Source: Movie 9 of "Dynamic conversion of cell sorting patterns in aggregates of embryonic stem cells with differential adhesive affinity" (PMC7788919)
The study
The authors mix mouse embryonic stem (ES) cells that differ in cell-cell adhesion (wild-type and E-cadherin-null), let them clump into aggregates in suspension culture, and ask how the cell types position themselves relative to each other over time.

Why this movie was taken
It is the control for a matching movie of wild-type plus E-cadherin-null cells. Here both populations are wild-type: one carries GFP-histone H2B driven by the beta-actin promoter (green), the other is unlabelled, mixed 1:1. Grey is the transmitted-light image, showing all cells. Single panel, labelled "WT x WT". Aggregates were pre-formed for 24 h before imaging under an inverted fluorescence microscope. The printed clock (read as hours:minutes) runs from 24:00 to 70:00, about 20 min per frame over 139 frames (the methods state 15 min). Scale bar 100 µm.

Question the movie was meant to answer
When both cell populations are wild-type, where are the labelled and unlabelled cells within the aggregate, and do their arrangement or the GFP signal change during imaging?

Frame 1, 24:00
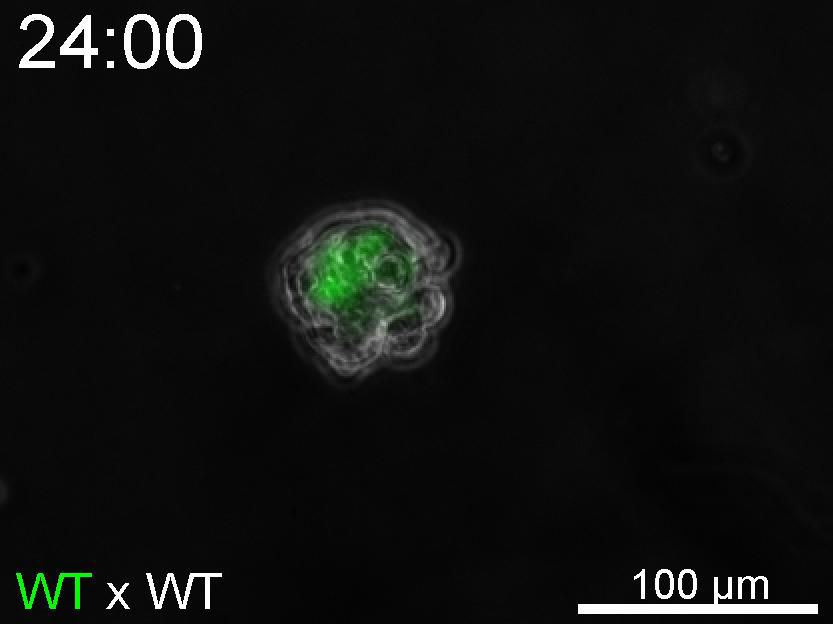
Mouse ES cells adhere to one another mainly through E-cadherin, whose extracellular domains bind like to like between neighbours while catenins link the cytoplasmic tails to cortical actin. In suspension, that adhesion together with cortical tension pulls loose cells into a compact ball, and differences in either property can drive sorting: in other work, wild-type ES cells sorted to the centre of aggregates and E-cadherin-null cells enveloped them (PMC3925315). Here both populations are wild-type, so adhesion should give neither a preferred position. The control asks whether the H2B-GFP label, chance or growth alone can create a pattern. H2B-GFP sits in chromatin and is inherited at division, so its signal reports where labelled nuclei and their descendants lie.

After 24 h the cells have formed a cohesive aggregate roughly 70 µm across. It is only partly compacted: one side has a smooth, continuous contour, while on the other, rounded cells still bulge out separately. Labelled nuclei are concentrated in one off-centre patch beneath the smooth side, and the bulging cells carry little or no GFP. This is neither an even mixture nor a clear core and shell. It probably reflects chance assembly or clonal growth of a few founder cells. Widefield imaging superimposes depths, so dim regions may still contain labelled cells out of focus.

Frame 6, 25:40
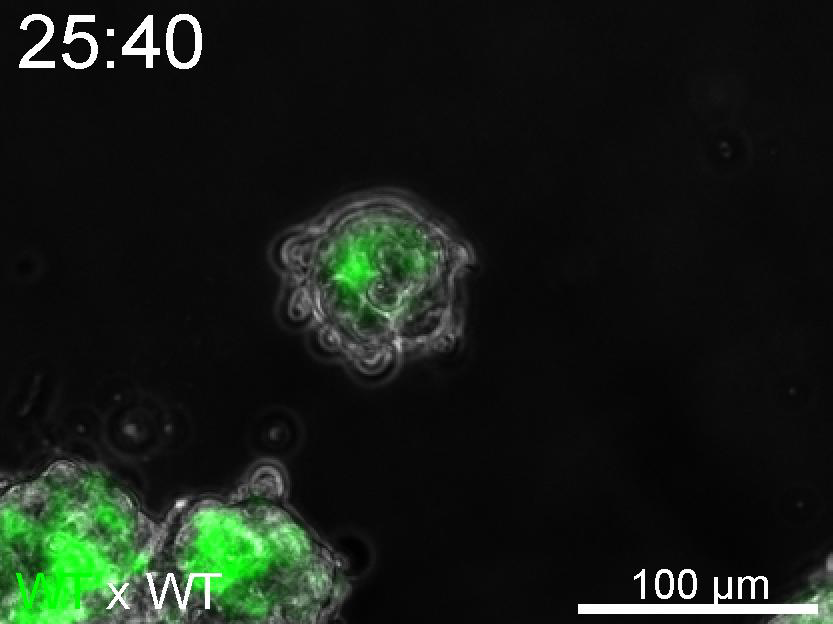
The surface cells of the original aggregate stay mobile while its interior holds together. The rounded bulges along its edge come and go between frames, and by 25:40 they also stud the side that was smooth, so the smooth and bulging halves I described were not a stable difference in compaction. Such quick turnover fits loosely attached cells shifting, rounding up or blebbing as cortical actomyosin contracts; some tumbling of the floating ball could add to it. The brightest H2B-GFP patch remains off-centre, but weaker signal now spans more of the interior. Modest cell mixing or a change in orientation or focus could explain that, and it is too soon to call it sorting.

From about 25:00, larger aggregates enter the field beside it, most likely drifting passively. Their H2B-GFP is brighter and patchy, with labelled and unlabelled regions both reaching near the edge. They probably contain more labelled nuclei through their depth, so their arrival is not a rise in expression. The original aggregate has not touched them.

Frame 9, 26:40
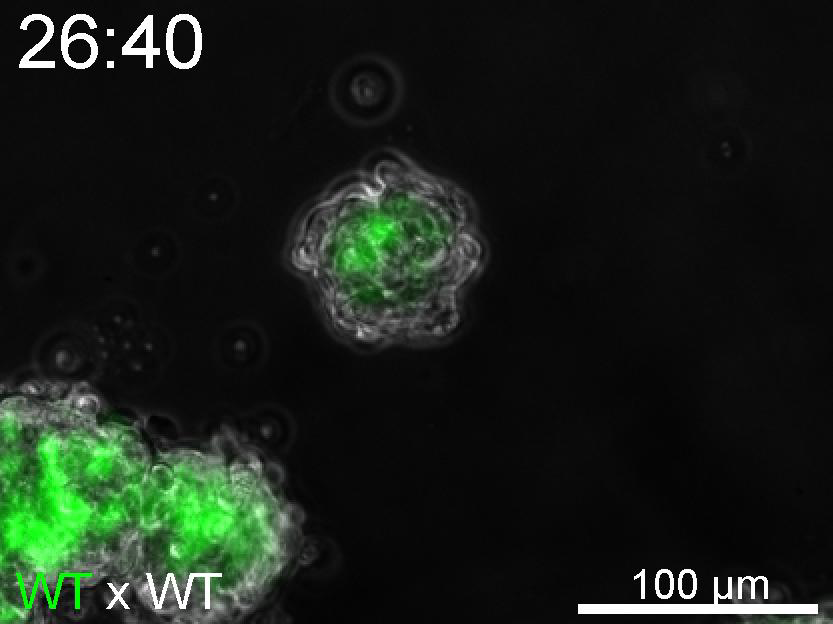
The two larger wild-type aggregates are coming together and probably beginning to fuse. A deep cleft separates them at 25:40 and narrows to close contact by 26:00; after they drift mostly out of view and back, cells fill much of the junction at 26:40, leaving only a shallow notch. Fusion would be expected when E-cadherin-bearing surfaces meet: new cadherin contacts form, and surface tension then rounds up the joined mass. Their shared drift fits attachment, but tumbling and overlap in depth could exaggerate the merging. Both keep patchy H2B-GFP, so their labelled and unlabelled cells have not visibly sorted.

The small aggregate stays separate and grows little. Its surface cells keep changing shape, and its brightest labelled patch remains off-centre. Contrary to my first impression, a mostly unlabelled rim now surrounds the labelled region on nearly all sides. The outer 12 µm carries only about 5% of the interior's mean GFP, whereas an evenly labelled ball would still show about half there, so the thin edge alone does not explain it. With matched adhesion, chance assembly seems likelier than true sorting, but neither is tested yet.

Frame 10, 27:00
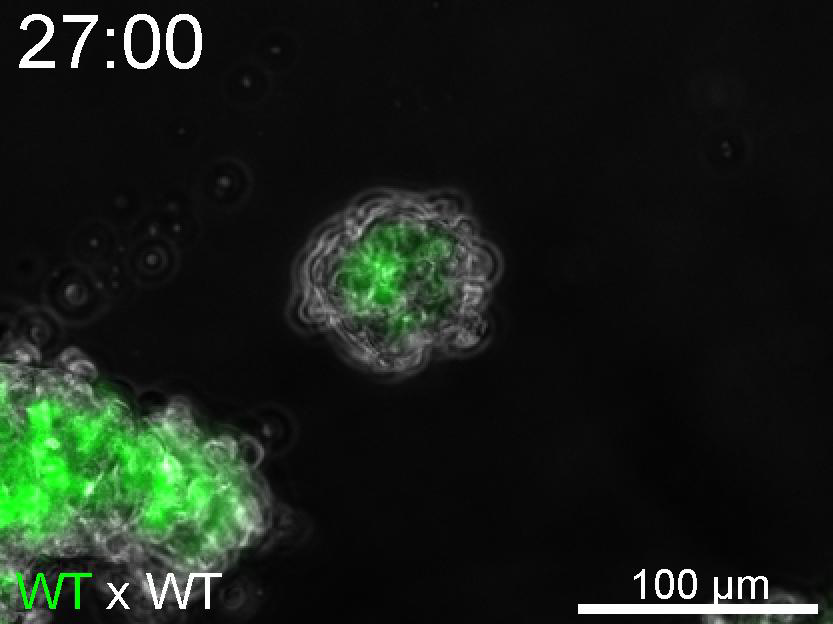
The two larger wild-type aggregates now hold together as one elongated mass, which strengthens the case for fusion over chance overlap. They have shifted together, cells run continuously across the junction along both its upper and lower edges, and only a shallow notch remains above. Joining within about an hour of close contact fits E-cadherin contacts zipping up between the two surfaces. Rounding into a single ball requires cells to rearrange, so it would be expected to take longer. H2B-GFP remains patchy, with bright groups in each half and a dimmer zone near the junction, so the two halves have joined without obvious mixing of their labelled cells. Some rounded, unlabelled cells still protrude at the edge.

The small aggregate has a somewhat rounder outline, though cells still bulge on one side. Its labelled region remains inside a largely unlabelled rim despite a slight shift and a changed internal pattern, so the rim is not a single-frame effect. The rim is far dimmer than a thin edge of labelled cells would be, so unlabelled cells probably do occupy most of it. That still does not establish sorting, because chance assembly of this one aggregate could leave the same arrangement.

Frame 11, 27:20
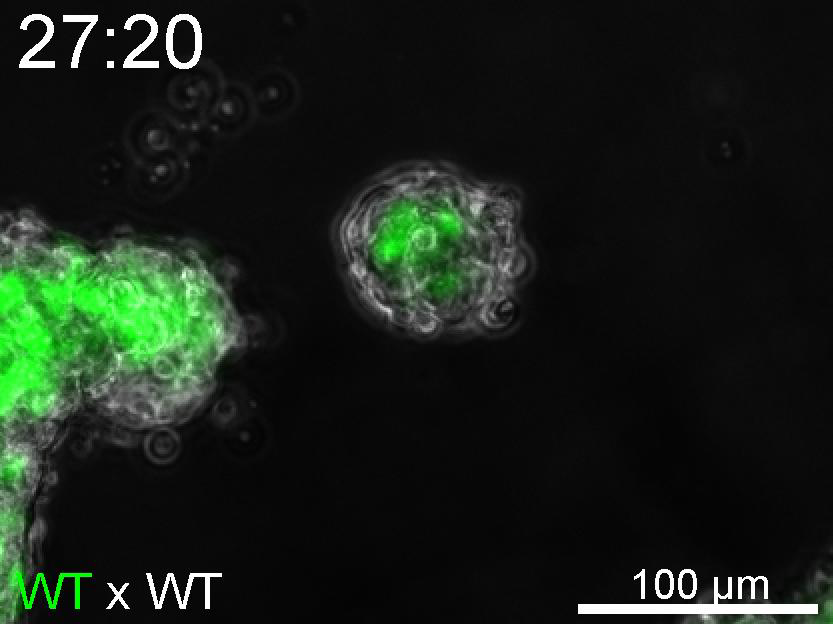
The joined wild-type aggregates behave as one cohesive body, which supports real attachment. The mass has shifted by most of an aggregate's width in 20 minutes and swung round without its two halves parting. That is too far and too coordinated for cell migration, so it is probably passive drift and turning. Another labelled aggregate now appears to adjoin it from below, where a dark gap lay at 27:00. Mostly unlabelled cells lie at that junction, but new adhesion and overlap in depth cannot yet be distinguished.

In the outer half, unlabelled cells form a cap on one side while H2B-GFP reaches close to the opposite surface. This is a lopsided patchwork rather than a labelled core with an unlabelled shell, as expected without an adhesion difference. The cap probably came into view by rotation; cells would hardly sort this fast.

The small aggregate has also drifted and remains separate. Its labelled region now looks split into several patches within the dim rim, which tilt or refocusing could produce without cells exchanging places.

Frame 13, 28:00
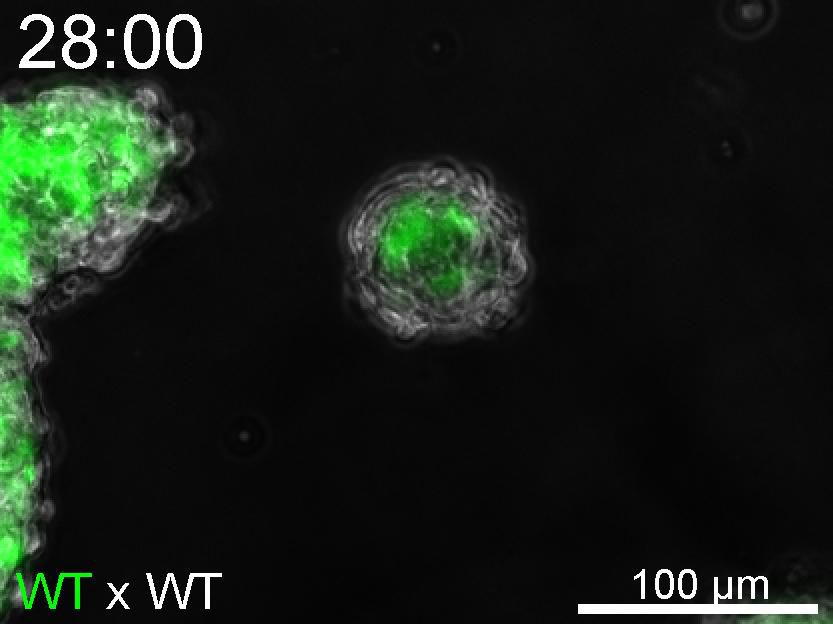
The large wild-type mass and the aggregate below it now move as a unit, so their contact is more likely real adhesion than overlap in depth. Between 27:40 and 28:00 the mass shifts by roughly half an aggregate's width, and the lower aggregate and the junction travel with it. A sharp notch remains between them, with a few unlabelled cells in it, so if they are fusing the surfaces have not yet rounded into one. Homophilic E-cadherin contacts would be expected to hold such a junction before cells rearrange across it.

The unlabelled cap on the outer half persists through the interval, though it looks thinner, while H2B-GFP still reaches close to the opposite edge. The lower aggregate also has labelled cells near its surface, so unlabelled cells have no general claim on the outside.

The small aggregate keeps its labelled interior and dim rim. Its separate patches look more continuous by 28:00, more likely from a change in tilt or focus than from cells regrouping.

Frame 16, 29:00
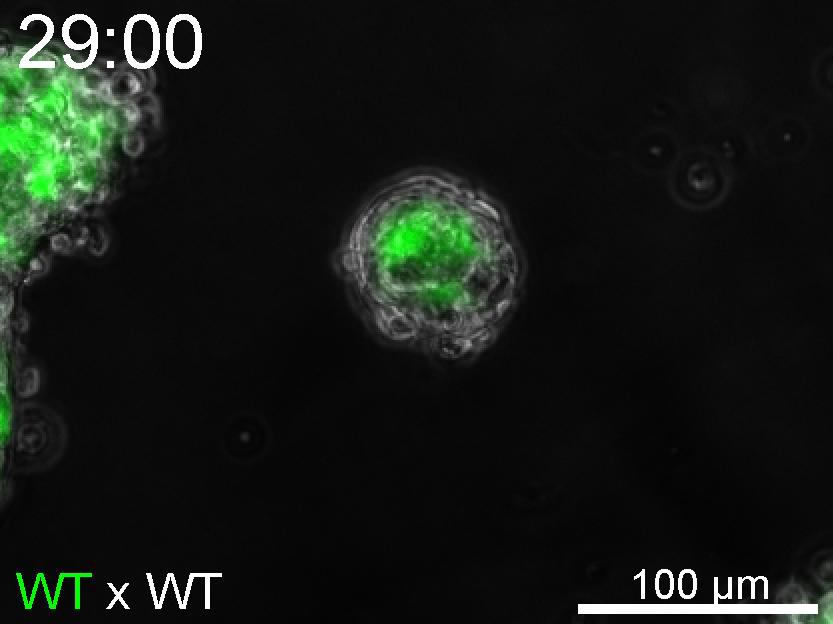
The small wild-type aggregate is probably compacting. Its upper contour becomes smooth and continuous by 28:20 and stays so through 29:00, while rounded cells persist mainly along the lower side. Tighter E-cadherin contacts and cortical tension could draw surface cells flush with their neighbours, although tilting could also carry loose cells out of profile. Its H2B-GFP stays inside the dim rim, as a large upper patch and a smaller lower one separated by a darker band. That arrangement holds for at least 40 minutes, so it more likely reflects real clusters of labelled cells than focus alone.

The large mass and the aggregate below it stay in contact while drifting partly out of view. The sharp notch between them opens into a broader angle, as expected if surface tension is smoothing a fusing junction, though turning could contribute. The unlabelled cap thins to a narrow fringe with scattered rounded cells, supporting a change of orientation over a stable outer layer. These protruding cells look weakly attached; whether they are dying is unclear.

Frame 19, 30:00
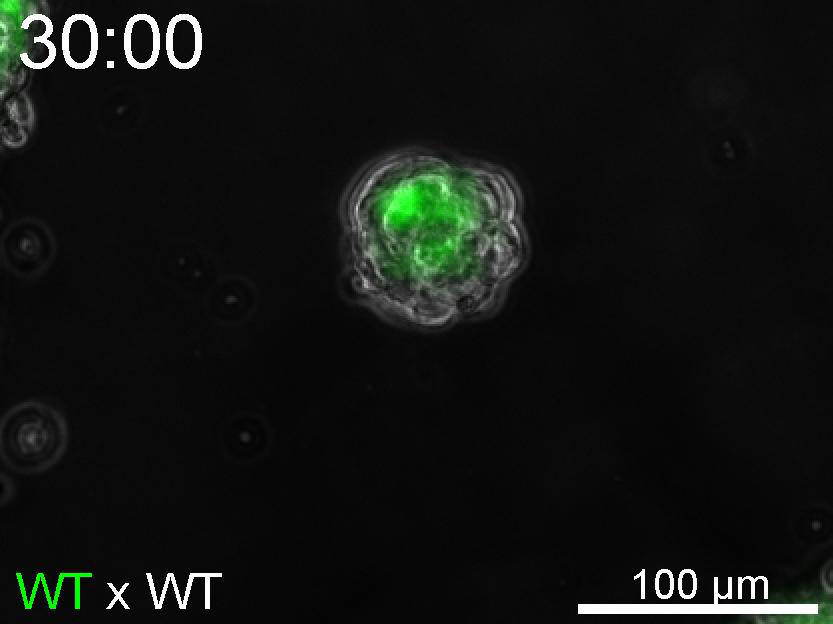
The small wild-type aggregate is still remodelling its surface rather than compacting steadily. Cells push out from its previously smooth upper flank, forming a distinct knob by 29:40 that becomes a broader, flatter lobe by 30:00, while the lower side, ragged at 29:00, becomes smoother. A cell or small group probably rounded up or was squeezed outward, then spread back against its neighbours as E-cadherin contacts and cortical tension rebalanced; slight turning could exaggerate this. This weakens my reading of one-way compaction.

The brightest H2B-GFP group keeps its off-centre place, but by 30:00 signal fills much of the dark band below it, joining it to the lower patch. Two labelled clusters may still exist, but the gap was less fixed than I inferred; small cell shifts, tilt or focus could close it. The unlabelled-looking rim persists. Summed GFP rises only about 10% in this hour but is now roughly 1.6 times its level in the first three hours, while the aggregate has barely widened. Labelled cells are probably multiplying or brightening, although settling toward the focal plane could add to it.

The large mass drifts almost entirely out of view, so its fusion can no longer be followed.

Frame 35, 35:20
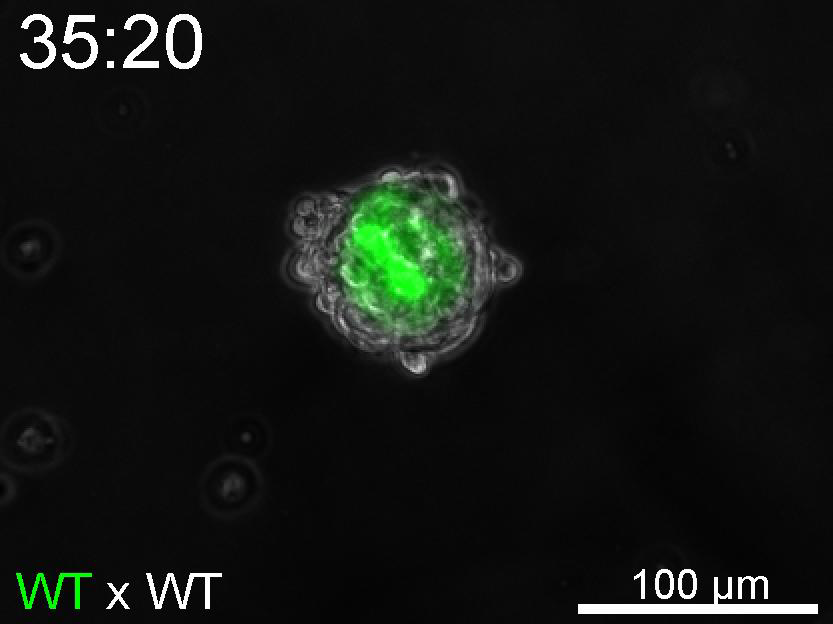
The small wild-type aggregate gains H2B-GFP faster than it grows, keeping its labelled cells inside while its surface loosens. Summed GFP rises about 1.7-fold from 30:00, most of it by 32:40, while the main body widens only from about 74 to 80 µm, and the signal ends as an intense oblique band. Division of labelled cells and histone accumulation could both contribute. The band's changing shape owes something to turning or focus, but a brief refocus would not give such a sustained rise.

Rounded cells protrude at 31:00 and 31:40, partly settle by 32:20-32:40, then stud much of the edge by 33:40. By 35:20 several bulge singly or in a clump, with no obvious GFP. They may be rounding for division, being squeezed out by cortical tension or dying; bright granules among the rim cells around 32:40–34:20 hint at death, but no marker tests it.

The unlabelled rim outlasts these changes and is a cell or more thick in places, with less than a tenth of the interior's mean signal, so thin-edge dimness alone explains it poorly. Labelled cells nearly reach the upper surface, however, and with matched adhesion, chance assembly or differential surface loss remain plausible.

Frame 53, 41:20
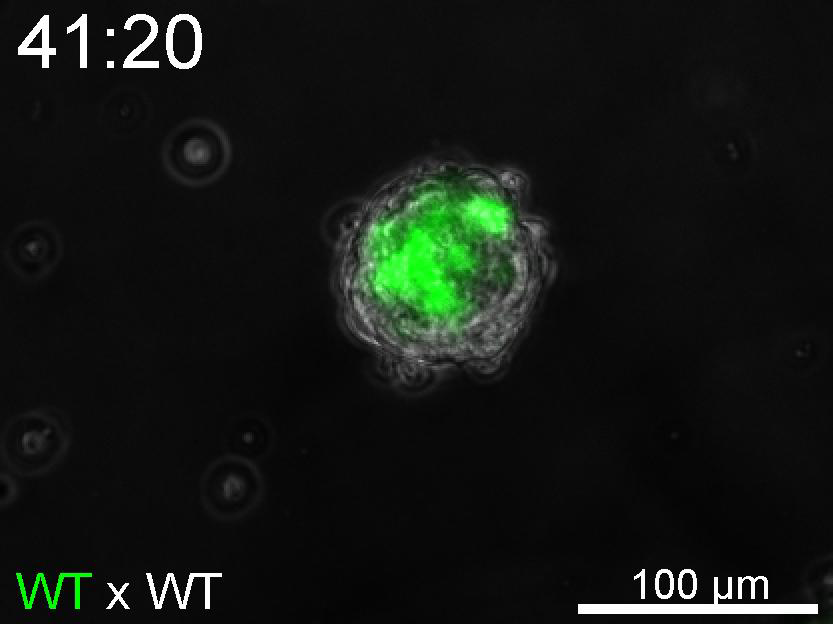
The small wild-type aggregate is probably growing while keeping its cells cohesive. Its main body widens from roughly 80 to 86 µm, and by 41:20 its outline is rounder, with fewer protruding cells. Division is the likely source, since ES cells in serum with LIF are reported to cycle in 11–14 h (PMC6541595), although flattening or turning could add apparent width. Surface cells still bulge out and settle back throughout, so E-cadherin adhesion and cortical tension are rounding a surface that keeps remodelling.

The H2B-GFP region changes shape while its summed signal climbs by about a third, slightly more than the estimated gain in volume, so labelled cells at least keep pace with growth. Its oblique band swings toward the opposite diagonal by 39:20, then resolves by 40:20 into a large patch and a smaller one across from it, both still present at 41:20. Rotation plus local cell movement or division could do this.

Labelled nuclei now lie within about a cell's width of the edge on two sides, while the unlabelled zone is thickest opposite the large patch. That lopsidedness weakens the core-and-rim reading and favours clustered labelled cells without a positional preference.

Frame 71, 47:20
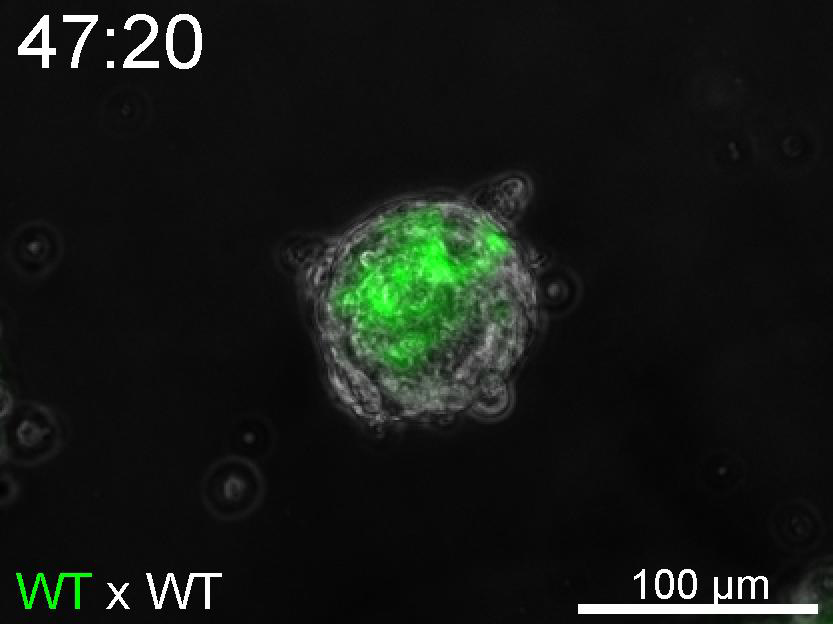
The wild-type aggregate keeps growing and rounding up while its H2B-GFP stops rising and its labelled cells keep their lopsided place. Its main body widens from about 86 to 94 µm, roughly a 30% gain in volume if spherical, and by 46:20 the upper contour is a smooth arc, as expected if E-cadherin contacts and cortical tension are flattening surface cells against their neighbours. A few cells escape this: an unlabelled knob beside the upper labelled patch persists from about 44:20, and by 47:00 it projects as a clump with dark granules in it. Those cells are probably being extruded and may be dying, though death is untested.

The two GFP patches connect by 43:20. The large one then loses its solid brightness and looks finer-grained, while the smaller one shrinks to a spot near the edge. Summed signal levels off by about 44:40 and is slightly lower by 47:20, so its mean falls by about a quarter as the aggregate enlarges. Slower label gain, promoter silencing or mixing could contribute, but so could focus, bleaching or a thicker aggregate. The broad unlabelled zone stays opposite the large patch throughout, so the aggregate has turned little and its cells have neither mixed evenly nor sorted into a centred core.

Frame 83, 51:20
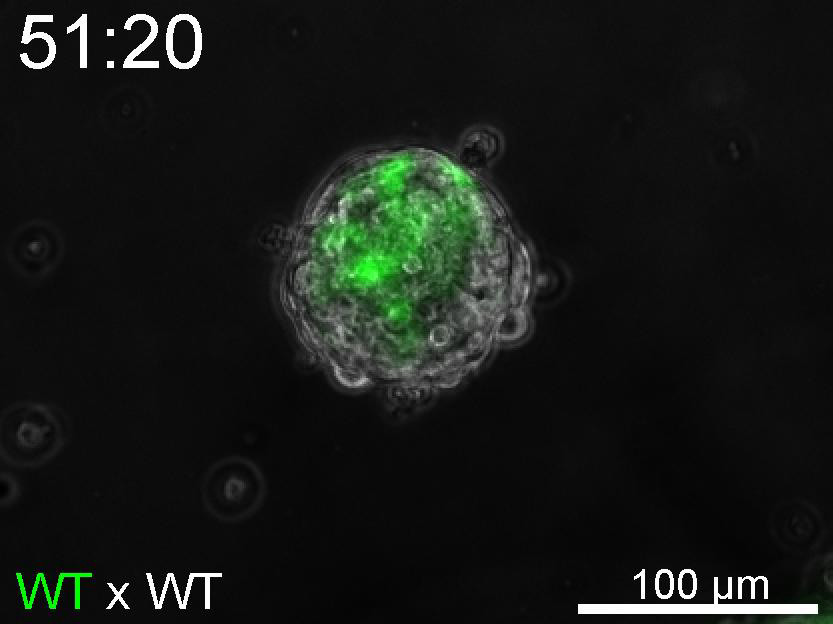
The wild-type aggregate keeps growing as a cohesive ball while its labelled cells become a looser patchwork. Its main body widens from about 94 to 102 µm, most plausibly through division, and by 51:20 it is nearly round. Low, flattened bulges along its flanks suggest surface cells spreading against their neighbours under E-cadherin adhesion and cortical tension. Early differentiation of the outer layer, as in embryoid bodies, is possible but unmarked here. The knob persists as a rounded clump over a dark, granular base, never reintegrating, which favours extruded and perhaps dying cells over live, weakly attached ones.

The broad bright H2B-GFP area breaks into separate foci from about 48:00, with weaker signal between them, and both foci and background are dimmer by 51:20. Summed GFP falls about 15% and its mean by more than a quarter, so the label no longer keeps pace with growth. Cell intermixing, promoter silencing or histone dilution could produce this, as could bleaching, focus or added thickness. The aggregate rocks by about 20° around 48:40, so some rearrangement is orientation. Labelled cells reach almost to the upper surface while the opposite side stays mostly unlabelled, further weakening any core-and-shell reading.

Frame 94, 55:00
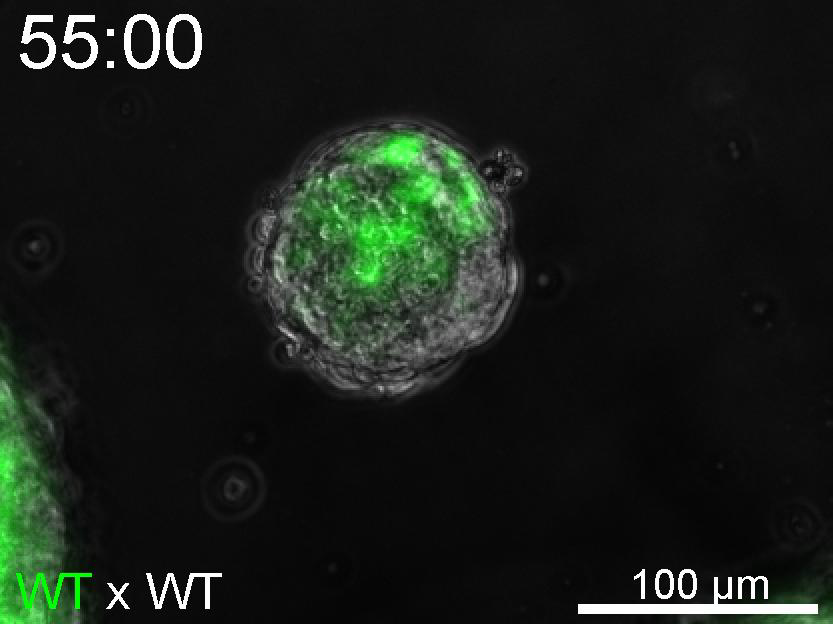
The wild-type aggregate keeps growing, probably by division, while its surface cells integrate into a smoother boundary. Its diameter rises from about 105 to 113 µm. Rounded cells along the lower edge thin out after 52:40, leaving broad, low bulges by 55:00, as expected if E-cadherin contacts and cortical tension draw surface cells flush. A few still protrude on the left flank. The upper knob, already dark and granular, resolves into a cluster of small dark beads between 51:40 and 52:40 and stays so, which suggests apoptotic fragmentation of extruded cells.

H2B-GFP is bright again in a superficial upper cluster from 51:40, and by 55:00 labelled cells form an arc along the upper right flank besides a central patch. The lowest point at 51:20 was therefore partly a passing change in tilt or focus. The mean over the aggregate stays near that level, however, little more than half its value around 42:40, so gradual dilution, silencing or bleaching is not excluded. The lower right sector remains largely unlabelled, so neighbourhoods persist without a labelled core.

A much larger labelled aggregate drifts in, untouched; whether it is the earlier fused mass is unknown.

